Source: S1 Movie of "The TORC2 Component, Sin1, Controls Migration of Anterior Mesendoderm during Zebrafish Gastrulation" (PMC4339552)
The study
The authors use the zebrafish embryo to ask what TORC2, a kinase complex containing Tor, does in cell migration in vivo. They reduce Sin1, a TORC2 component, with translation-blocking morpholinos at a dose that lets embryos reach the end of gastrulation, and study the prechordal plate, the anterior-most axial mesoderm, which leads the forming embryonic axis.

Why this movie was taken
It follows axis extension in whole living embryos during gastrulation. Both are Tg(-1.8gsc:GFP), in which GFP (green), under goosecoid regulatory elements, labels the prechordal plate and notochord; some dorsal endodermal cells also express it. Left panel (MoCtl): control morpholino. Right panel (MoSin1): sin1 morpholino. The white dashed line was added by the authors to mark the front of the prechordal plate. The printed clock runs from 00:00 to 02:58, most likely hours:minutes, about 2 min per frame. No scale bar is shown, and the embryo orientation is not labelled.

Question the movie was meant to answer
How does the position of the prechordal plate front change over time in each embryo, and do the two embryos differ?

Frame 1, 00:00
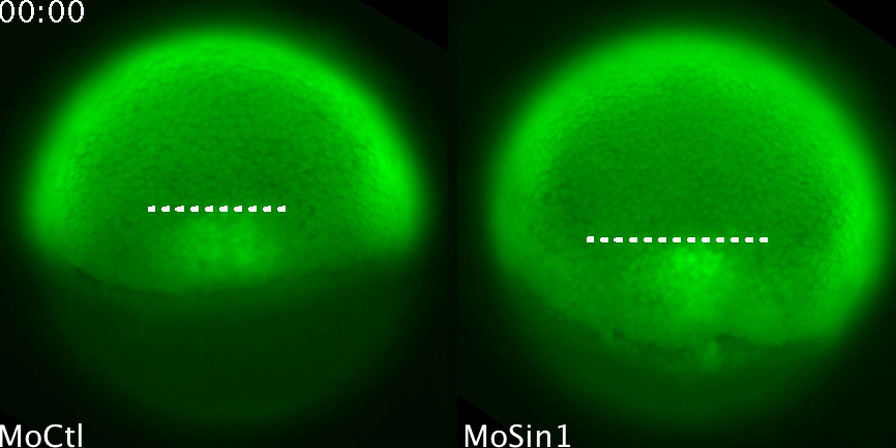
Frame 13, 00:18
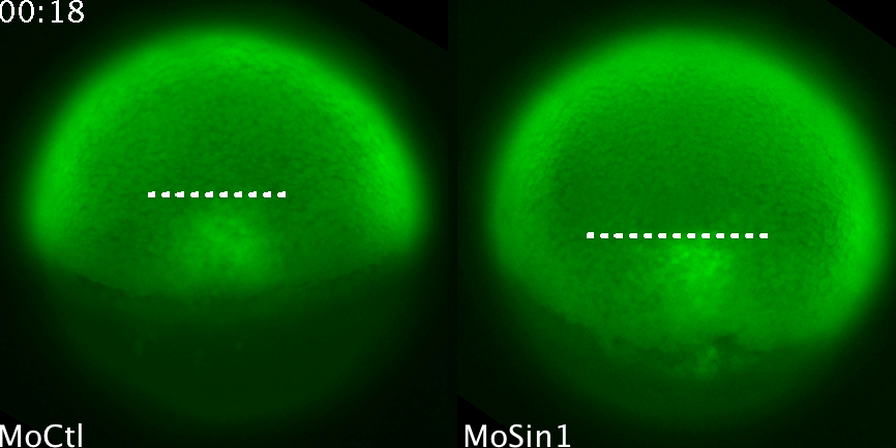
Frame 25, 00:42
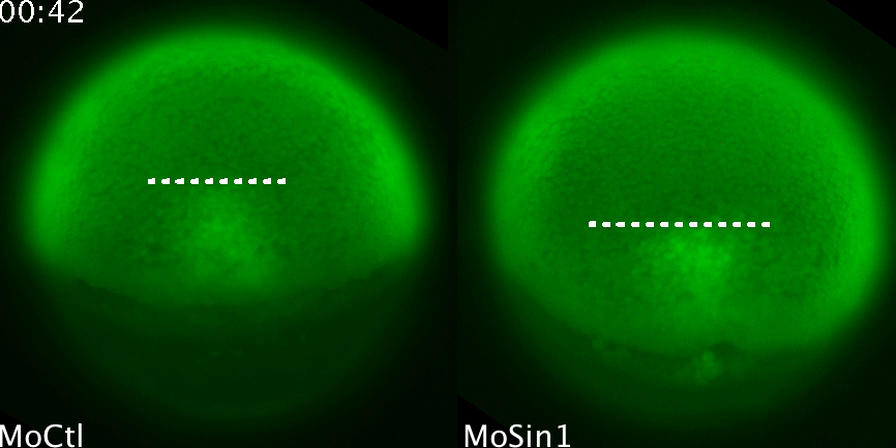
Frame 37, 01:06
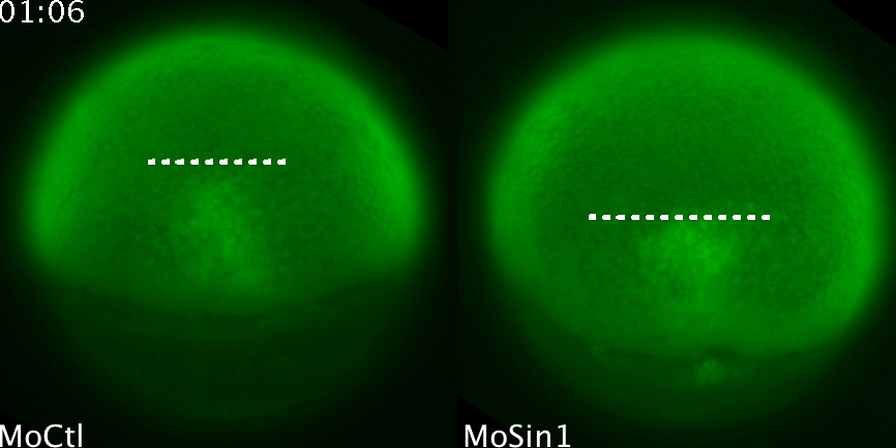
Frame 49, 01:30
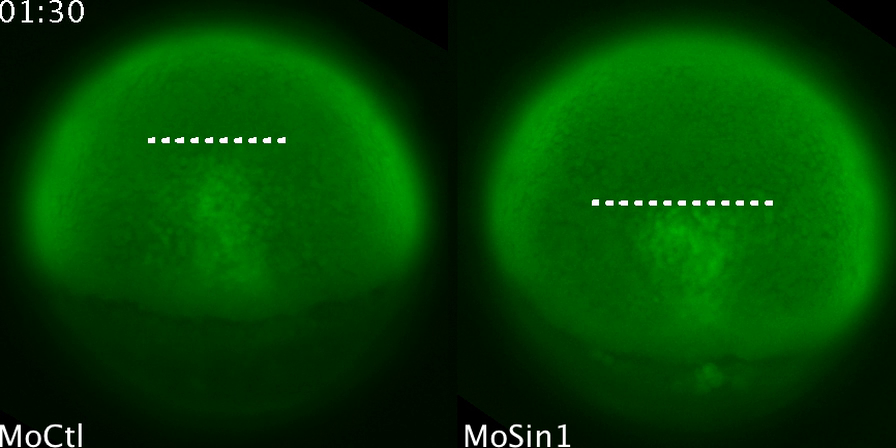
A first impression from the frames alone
No simple time shift lines the morphant up with the control: epiboly is advanced for such a short axis. At 00:00 the morphant's dorsal margin already lies about as far vegetally as the control's does at 02:58, or slightly farther. Yet its labelled axis is then only about a third to two-fifths as long as the control's final axis. By 02:58 the morphant margin is lower still, and its axis remains clearly shorter than the control's. Staged by epiboly, the morphant would be the older embryo, so a younger or merely delayed embryo does not explain the short axis. Axis extension seems uncoupled from blastoderm spreading. Front-to-margin length also depends less on embryo roll than front height does. Tilt remains the main caveat, because the morphant margin is uneven and its lateral margin looks less advanced than the dorsal one.

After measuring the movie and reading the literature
Morphant axis short for how far tissue has spread
In the one pair of fish embryos in this movie, the embryo with reduced Sin1 has a shorter body axis than its control although its cell sheet has already spread further over the yolk, but two control embryos from the same paper differ from each other by about as much, so the difference cannot yet be put down to Sin1.

The comparison the reader made is right in the pixels, for one control and one morphant. The sin1 morphant begins with its dorsal margin where the control's ends three hours later (340 vs 342 px), yet its labelled axis is then 39% of the control's final length, and 78% at the end. The authors' dashed line runs ahead of the bright signal in the control; using the signal itself, the end deficit is 16-19% instead of 22%.

The test needed first was tilt. I traced each margin and fitted it as a plane cutting a sphere. With one tilt per embryo both lean towards the viewer by about 25 degrees, and the morphant stays ahead: about 60 to 68% epiboly against 44 to 59%. Control-like epiboly would require some 40 degrees of tilt and a worse fit. So a younger morphant is unlikely to explain this pair.

The second test was control spread, and it came out against the claim. At the same axis length (about 80 degrees of arc) the S1 control's margin is at about 100-106 degrees from the animal pole and the S4 control's at about 121-131. Two controls thus differ at least as much as morphant and control do. The third was repetition. S4 holds the only other usable pair: uncorrected, its control has the more vegetal margin, against the finding; corrected, the morphant again has the shorter axis at the more vegetal margin. I count that as unresolved.

'Uncoupled' goes too far. During the movie the morphant's margin advances at 0.56 of the control rate and its axis at 0.60, so axis gained per degree of epiboly is no lower than in the control (3.9 vs 3.7). The mismatch is an offset present from the first frame. 'Advanced' also misleads: the paper reports delayed epiboly in these morphants, so the morphant was probably the older embryo. That is inference; no ages are given in the passages I read.

The paper has the ingredients: a half-speed front in 9 control and 11 morphant embryos, and the epiboly delay. Fig 2A shows the unequal starts without comment. I found no relation of axis length to epiboly. The nearest known case is nhsl1b, where lateral mesoderm lags the margin with epiboly not significantly changed.

Best reading, at about even odds: sin1 loss had already held back axial migration before filming. Cause, timing and generality are untested. The firm lesson is that these two panels are not stage-matched by epiboly.

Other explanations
1. Embryo-to-embryo and orientation spread, 0.3. At axis arc about 80 deg the S1 control has margin angle about 100-106 deg and the S4 control about 121-131 deg: 2 controls differ by at least as much as the S1 pair does (about 15-20 deg). Extending the S4 control back with the S1 control slope gives about 121 deg at 63 deg axis (inference), near or beyond the S1 morphant's 111-119 deg, so the morphant is not outside the range of the 2 controls. The S4 fit is loose and the dates and stages are unknown.
2. Tilt or a non-spherical, uneven margin, 0.1. Against: similar fitted tilts, about 40 deg needed, left and right halves of the morphant's first margin within about 1 deg (102.6, 101.5). For: worse morphant fit, no lateral view.
3. Plain delay or a younger morphant, 0.05. Predicts a less vegetal margin; opposite seen in 1 of 1 pair.
4. Sin1 loss uncouples axis extension and spares epiboly, 0.05. Against: the margin slows in the movie; the paper states epiboly delay; Fig 1J and K (one embryro each, by eye) show ta domains reaching similar heights at similar margins, though ta does not show the prechordal plate.
5. Dashed-line bias. It exists, chiefly in the control, but the end deficit remains 16-19% with signal fronts at three levels. It does not explain the result alone.

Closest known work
Nearest: PMC11871229 (nhsl1b; passages opened). Front-to-margin distance of lateral mesoderm grows less in morphants (95 vs 138 um in an hour) with epiboly not significantly different, checked separately from the animal pole. Same: mesoderm advance measured against the margin and lagging epiboly. Differs: lateral mesoderm, another gene, embryos selected for similar starting front-to-margin distance at 60% epiboly.
PMC4339552 (source, opened): slower front and delayed epiboly in sin1 morphants; no axis-against-epiboly comparison found.
PMC6365057 (fz7a/b; passages opened): prechordal plate slows and later moves backwards during gastrulation; different pathway.
PMC2565064 (zdia2) and PMC3073981 (ptenb), passages opened: epiboly and axis extension both reduced, axis scored as an angle.
PMC3798184 (ethanol), passages opened: epiboly delay with other gastrulation defects.
PMC6023614 (pitx2c), passages opened: shorter, wider notochord with normal patterning.
Left as new: only the sin1 case, in one pair, that the axis is short for its epiboly from the first frame.

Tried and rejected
Expected tilt to explain the offset: fitted tilts were near equal. Expected the author line to make the difference: it exaggerates the control, but the order stays. Expected epiboly to be spared during the film: it slows by nearly the same factor as the axis, against the reader's reading. Used S4 as replication: raw and corrected margin orders disagree, against a clean repeat; S4 fronts were read by hand, its morphant circle fit is loose (median residual about 8 px), its apparent morphant margin moves up by about 5-6 deg during the movie, and the fit failed for the late control frame (0 or 9 points), so that frame was dropped. Not done: lateral views, common clock, more embryos, joint error estimate.

